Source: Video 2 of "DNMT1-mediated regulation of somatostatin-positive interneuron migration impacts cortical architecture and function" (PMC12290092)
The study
The authors delete the DNA methyltransferase gene Dnmt1 in postmitotic SST+ cells of mice and test what this does to these inhibitory interneurons, which arise in the basal telencephalon and migrate into the cortex, and to the cortex itself.

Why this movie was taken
It is the knockout half of a live-imaging pair; Video 1 is the control (Sst-Cre/tdTomato). Filmed here is a 350 µm coronal organotypic brain slice from an E14.5 Sst-Cre/tdTomato/Dnmt1 loxP2 embryo. TdTomato, shown in grey, marks the SST+ cells; other cells are not labelled. Single panel, a maximum projection of merged tiled z-stacks (8–10 µm steps). Printed labels: Dorsal, Lateral, MZ (marginal zone), CP (cortical plate), VZ (ventricular zone); dashed lines are drawn on the image but not explained. One frame per 15 min; the printed clock runs from 0.00 to 23.50 hours (the supplement says 20 hours). Scale bar 100 µm.

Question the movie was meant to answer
How do Dnmt1-deleted SST+ interneurons move within the cortex: in which zones, in which directions and how fast?

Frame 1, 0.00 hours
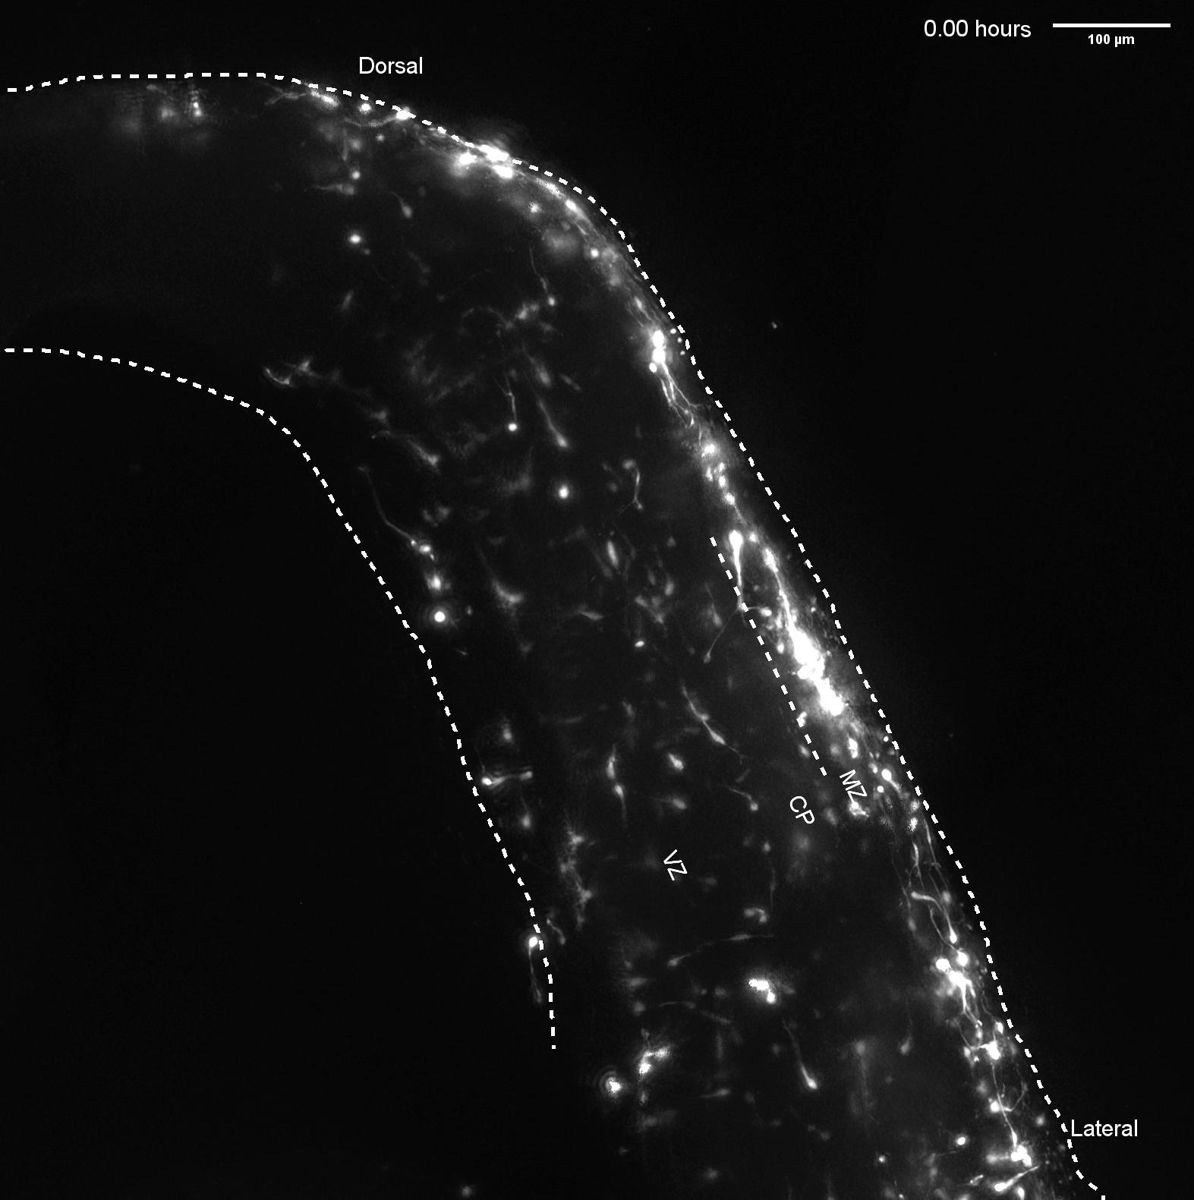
SST+ interneurons are born in the basal telencephalon, mainly the medial ganglionic eminence, and reach the cortex by long tangential migration. In other work, they travel in a superficial stream through the marginal zone (MZ) and a deep one through the intermediate and subventricular zones, held there partly by CXCL12, and only later turn into the cortical plate (CP). Each cell extends a leading process that samples guidance cues, then pulls its nucleus forward in steps. DNMT1 maintains DNA methylation in dividing cells, but in postmitotic interneurons it also shapes gene expression, including migration programmes. Here Sst-Cre switches on tdTomato and should delete Dnmt1 in the same cells, though the frame cannot show how much protein remains. The experiment asks whether these neurons still keep their routes, headings and pace.

At the start, knockout cells have already colonised the lateral-to-dorsal cortical wall, so deletion has not prevented entry. Most crowd into the MZ, where long processes run parallel to the pia, as expected of tangential migrants. Fewer cells scatter through the deep wall, many unipolar or bipolar with tangential, oblique or radial processes, while the CP between is sparse. Shape suggests motility, but direction and speed await later frames.

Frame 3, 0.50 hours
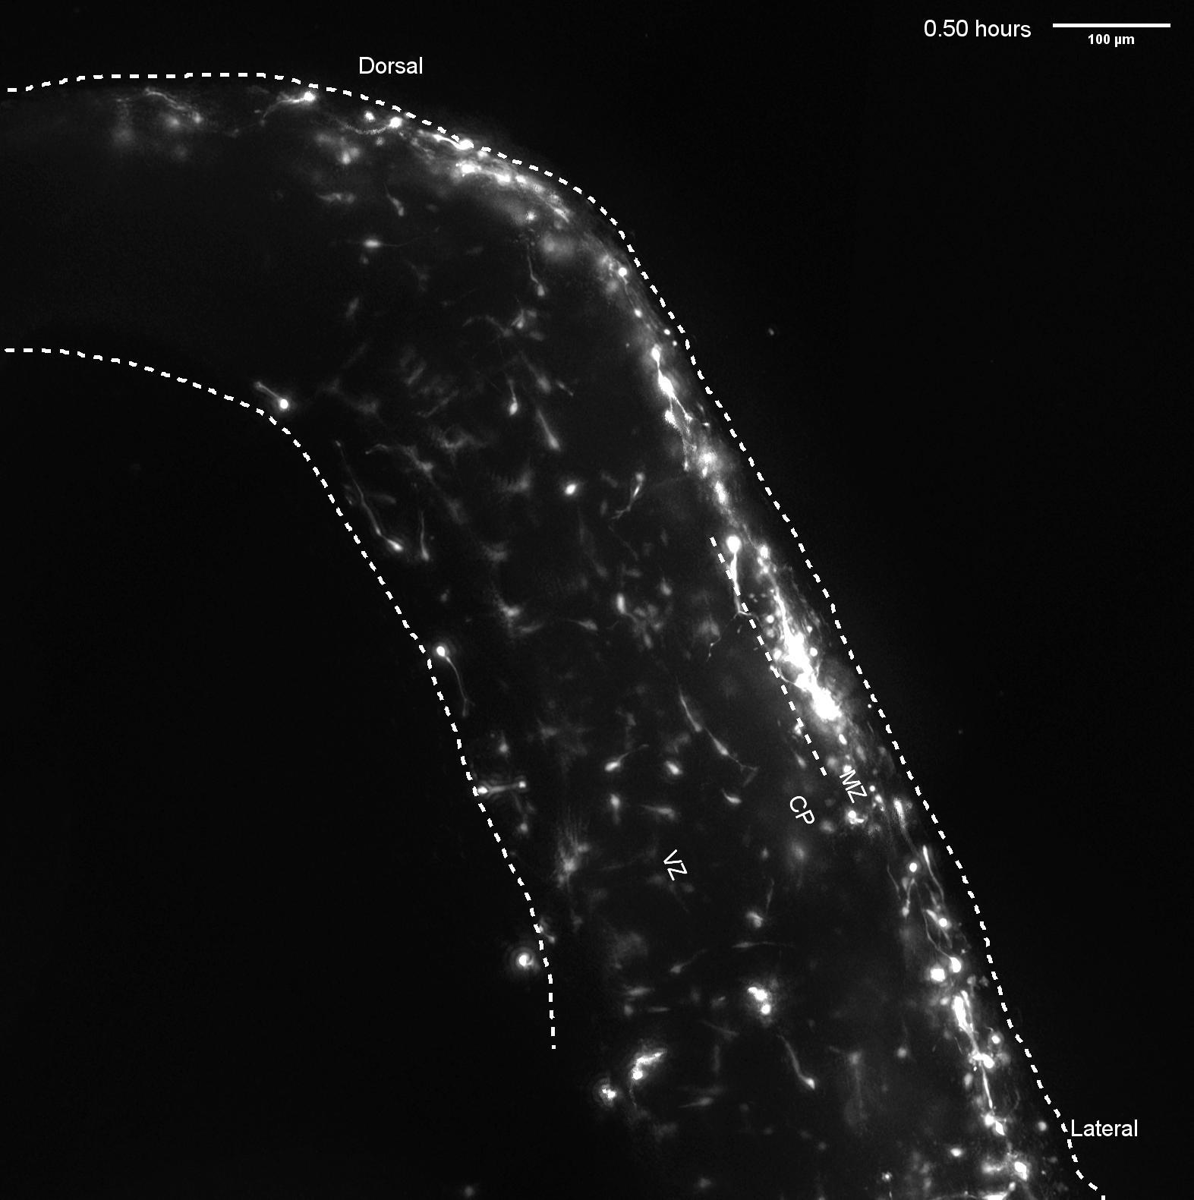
The knockout interneurons are motile, and they advance by pulling the soma along a process already laid down. In the deep wall, one soma climbs about 15–20 µm into its pia-directed process, which shortens ahead of it, as expected of nucleokinesis. Along the ventricular surface, another advances about 20–25 µm behind a long dorsally pointing process. That is roughly 30–50 µm/h, within the range reported for cortical interneurons in slices, but two intervals are too few for an average and there is no control here.

Headings are mixed. In the dorsal MZ a cell steps medially behind its process, while some MZ somata further lateral appear to shift laterally, though crowding makes identities uncertain. Other deep cells remodel: one seems to swap a process along the wall for an oblique one, and a cell at the ventricular edge loses its visible process and rounds up, perhaps pausing, turning or becoming unhealthy. The dense MZ cluster barely moves, so the displacements are not simple slice drift. The CP remains sparse.

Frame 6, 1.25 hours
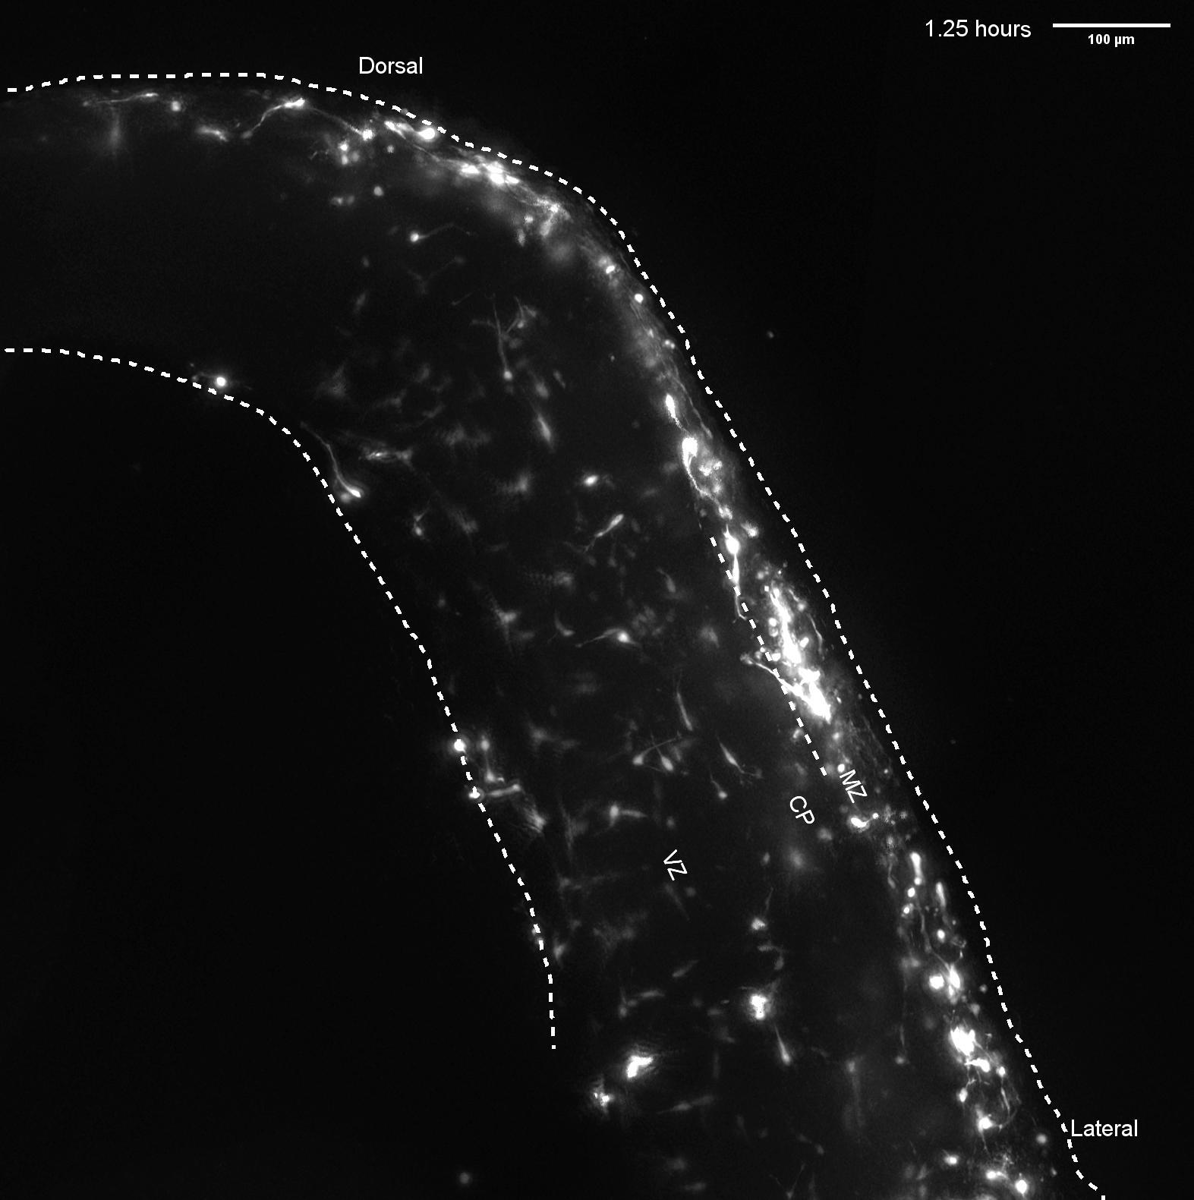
SST+ interneurons along the ventricular surface migrate persistently but in opposing directions, so Dnmt1 deletion has not stopped these cells from moving. Two advance dorsally and medially by about 55 µm each, one following its long leading process. A third, more lateral cell covers about 80 µm the other way, matching the heading of its earlier process. These 70–105 µm/h speeds exceed the earlier 30–50 µm/h estimate, but they come from a few isolated, fast cells. Their unequal steps fit nucleokinesis, while the opposing routes argue against simple slice drift.

MZ headings are also mixed: dorsal cells edge medially, whereas a bright pair on the lateral slope probably shifts laterally by about 50 µm, though crowding leaves identity uncertain. The dense cluster stays put, but a process with a forked tip grows from it across the MZ/CP border, perhaps sampling a radial route; no soma clearly follows yet. Deeper cells mostly remodel processes or make shorter moves, and the CP stays sparse.

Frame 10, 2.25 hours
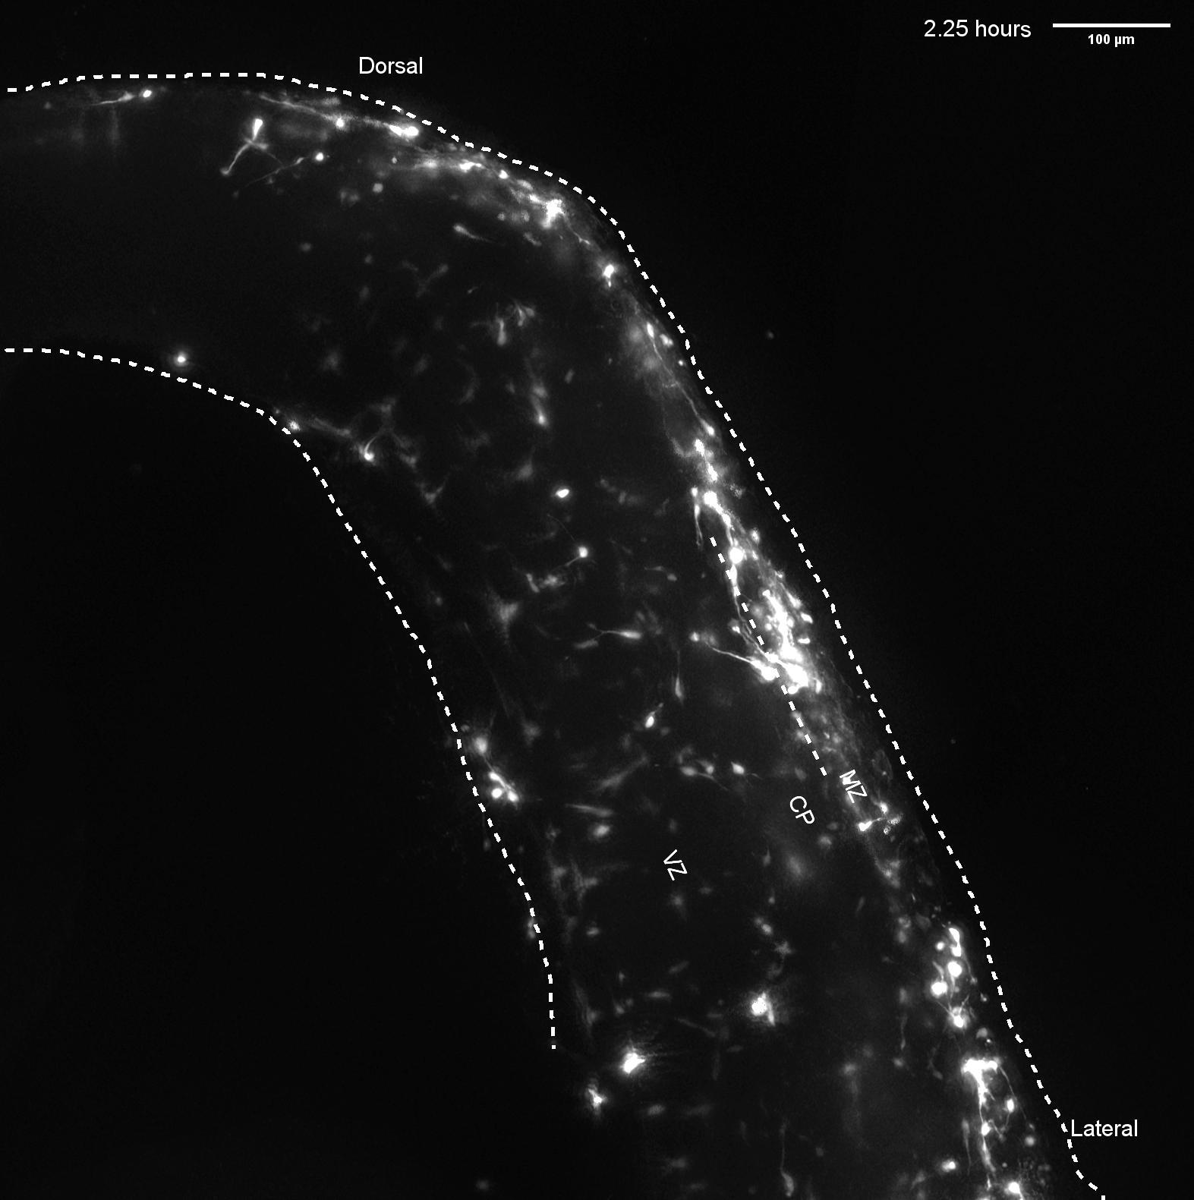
At least one knockout SST+ interneuron is now turning out of the marginal zone, from tangential toward radial migration. The process from the dense cluster lengthens into the CP by about 40 µm, and only late in the hour does a bright soma appear at its base on the MZ/CP border. That order fits exploration followed by nucleokinesis, although full CP entry is not yet visible. In the dorsal MZ, another cell shifts medially about 30 µm and redirects its process inward, probably a similar change of heading.

Others stay tangential. Far lateral MZ cells stream laterally at about 70 µm/h, opening a sparse stretch behind them, and the bright pair on the slope probably continues the same way. At the ventricular surface, two cells keep moving dorsomedially, by roughly 40 and 75 µm, though the second is harder to track. Nearby ventricular-edge cells shorten processes and round up while shifting slightly into the wall. Bright deep clumps stay fixed, arguing against drift. Whether Dnmt1 loss biases these choices needs the control.

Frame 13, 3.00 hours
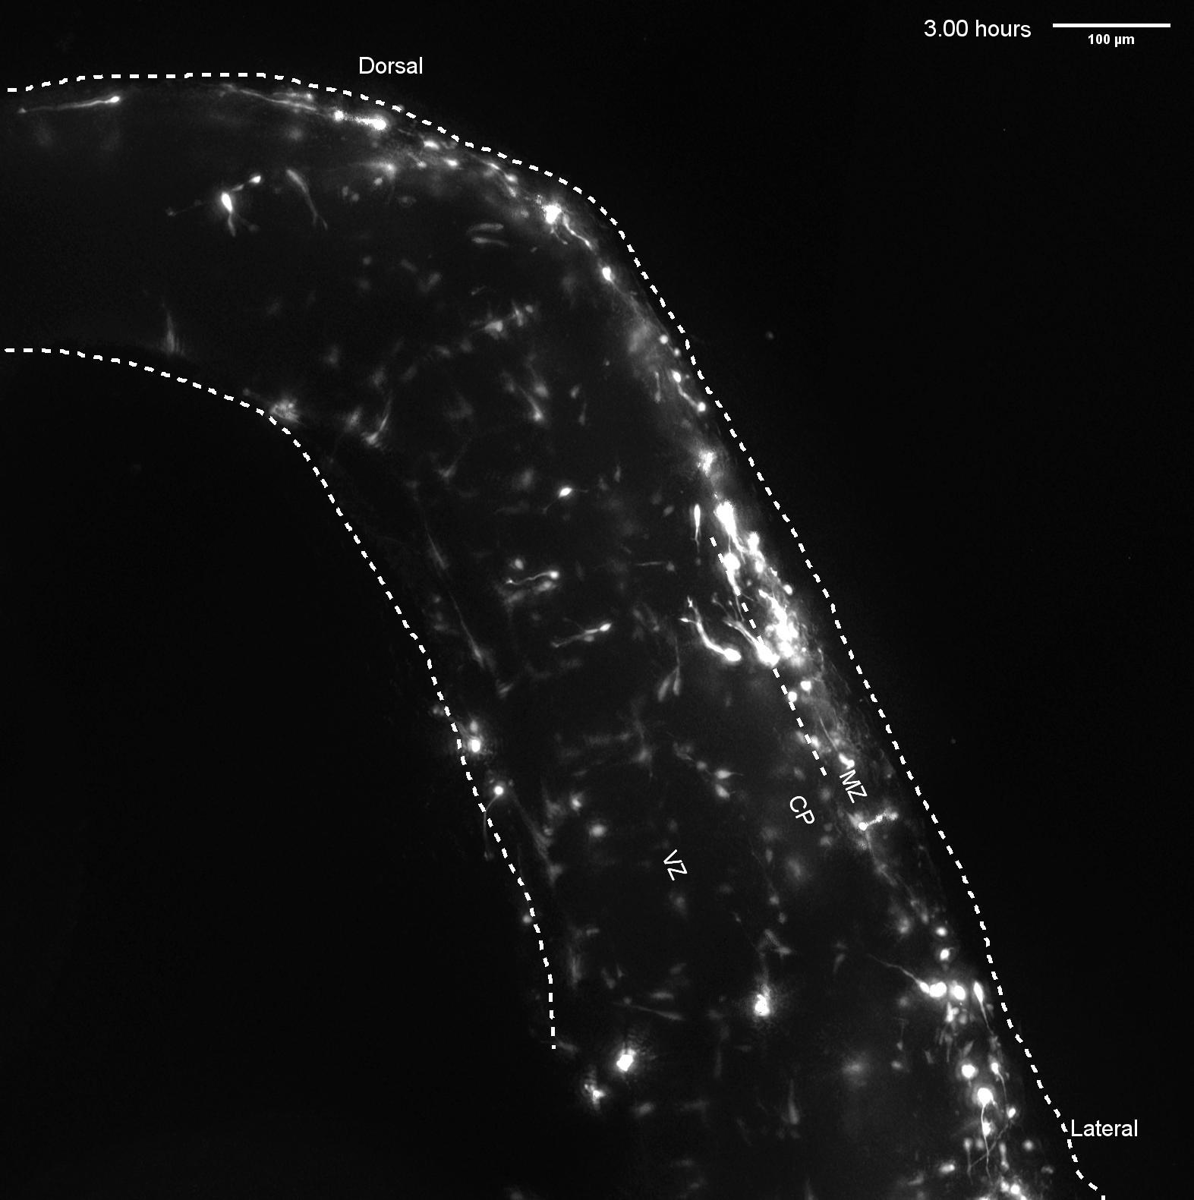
At least two knockout SST+ interneurons have now carried their somata out of the marginal zone, so Dnmt1 loss does not block this switch to inward migration. At the cluster, the soma behind the forked process crosses into the CP, advancing about 30 µm, nearly all in the last half hour. Its process also bends dorsally, so the cell may be steering obliquely; a second bright cell extends a process across the border behind it. In the dorsal MZ, the cell that had redirected its process follows it inward by about 70 µm, roughly 90 µm/h, confirming the suspected turn.

Other cells keep tangential courses: a neighbouring soma travels about 55 µm medially within the wall, while the most medial MZ cell steps 25 µm behind a lengthening process. The lateral MZ group probably shifts laterally again, but one member now sends a long process inward, perhaps testing the CP. Isolated turns cannot show whether exit is premature or more frequent than in controls.

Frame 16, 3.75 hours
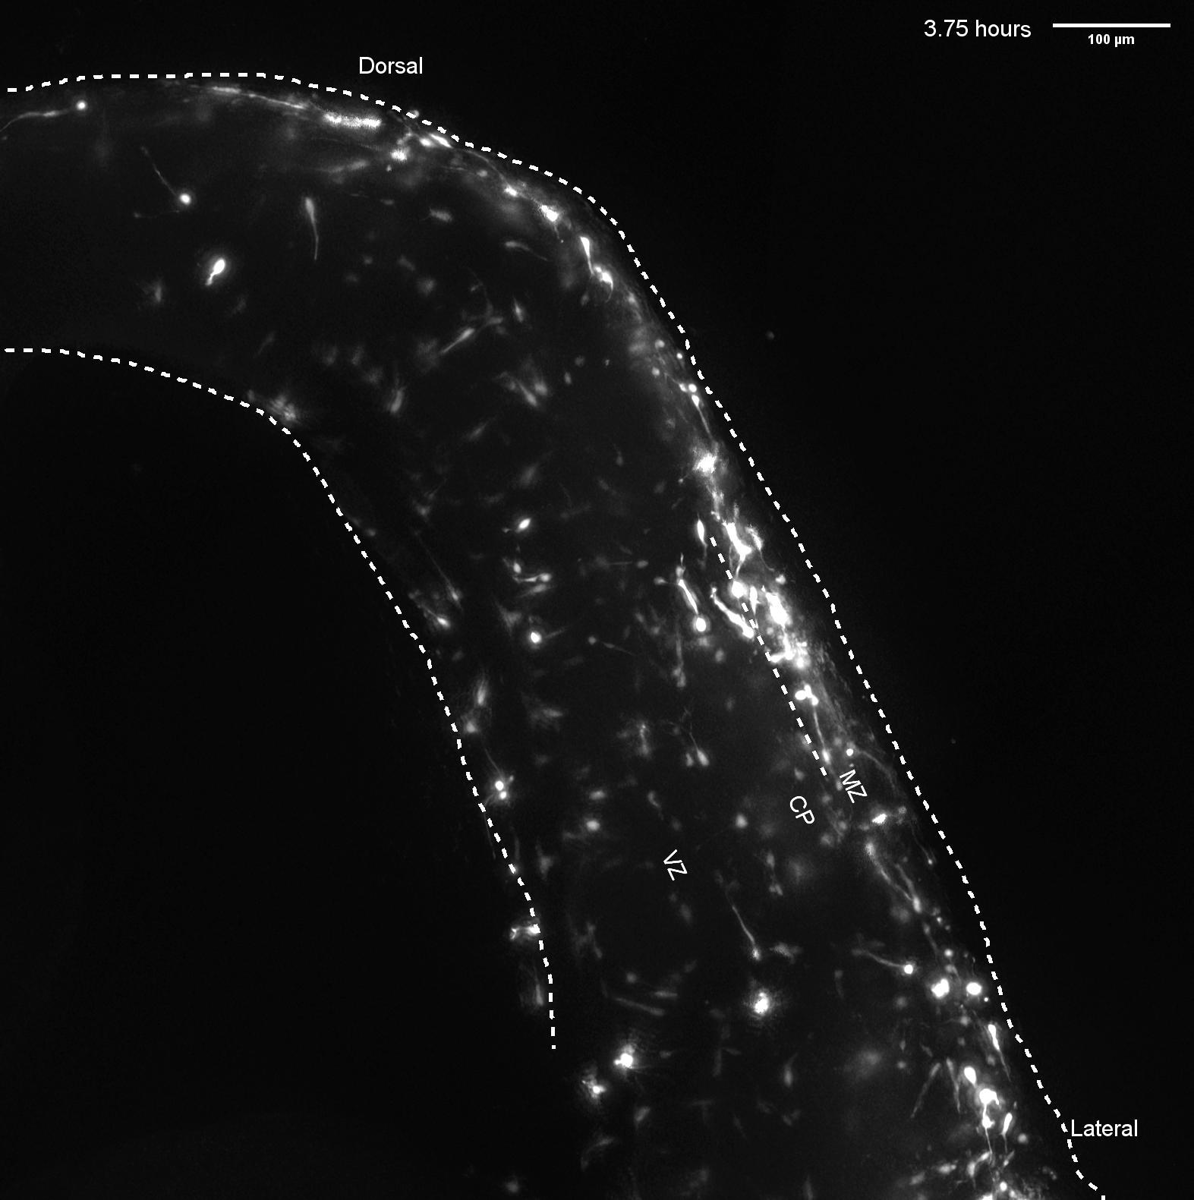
Inward migration is spreading: SST+ interneurons now enter the CP from more than one site, and some deep cells head for the ventricle. The first cluster cell advances about 40 µm, mostly in one step, but its process now points dorsally, so it is steering obliquely rather than diving straight in. The bright cell behind it pulls its soma to the MZ/CP border. Far laterally, the inward process first lengthens and then its soma follows by about 25 µm, so that probing led to at least one inward step.

In the dorsal wall, the branched cell drops its side processes and moves about 55 µm inward, fastest at the end, probably having settled on one branch. Its neighbour runs medially at about 80 µm/h, then raises a process toward the pia. Midway through the wall, two cells move roughly 45 and 60 µm toward the ventricle; the second ends rounded, perhaps pausing. Ventricle-directed migration is also known in normal interneurons, so it cannot be credited to Dnmt1 loss here.

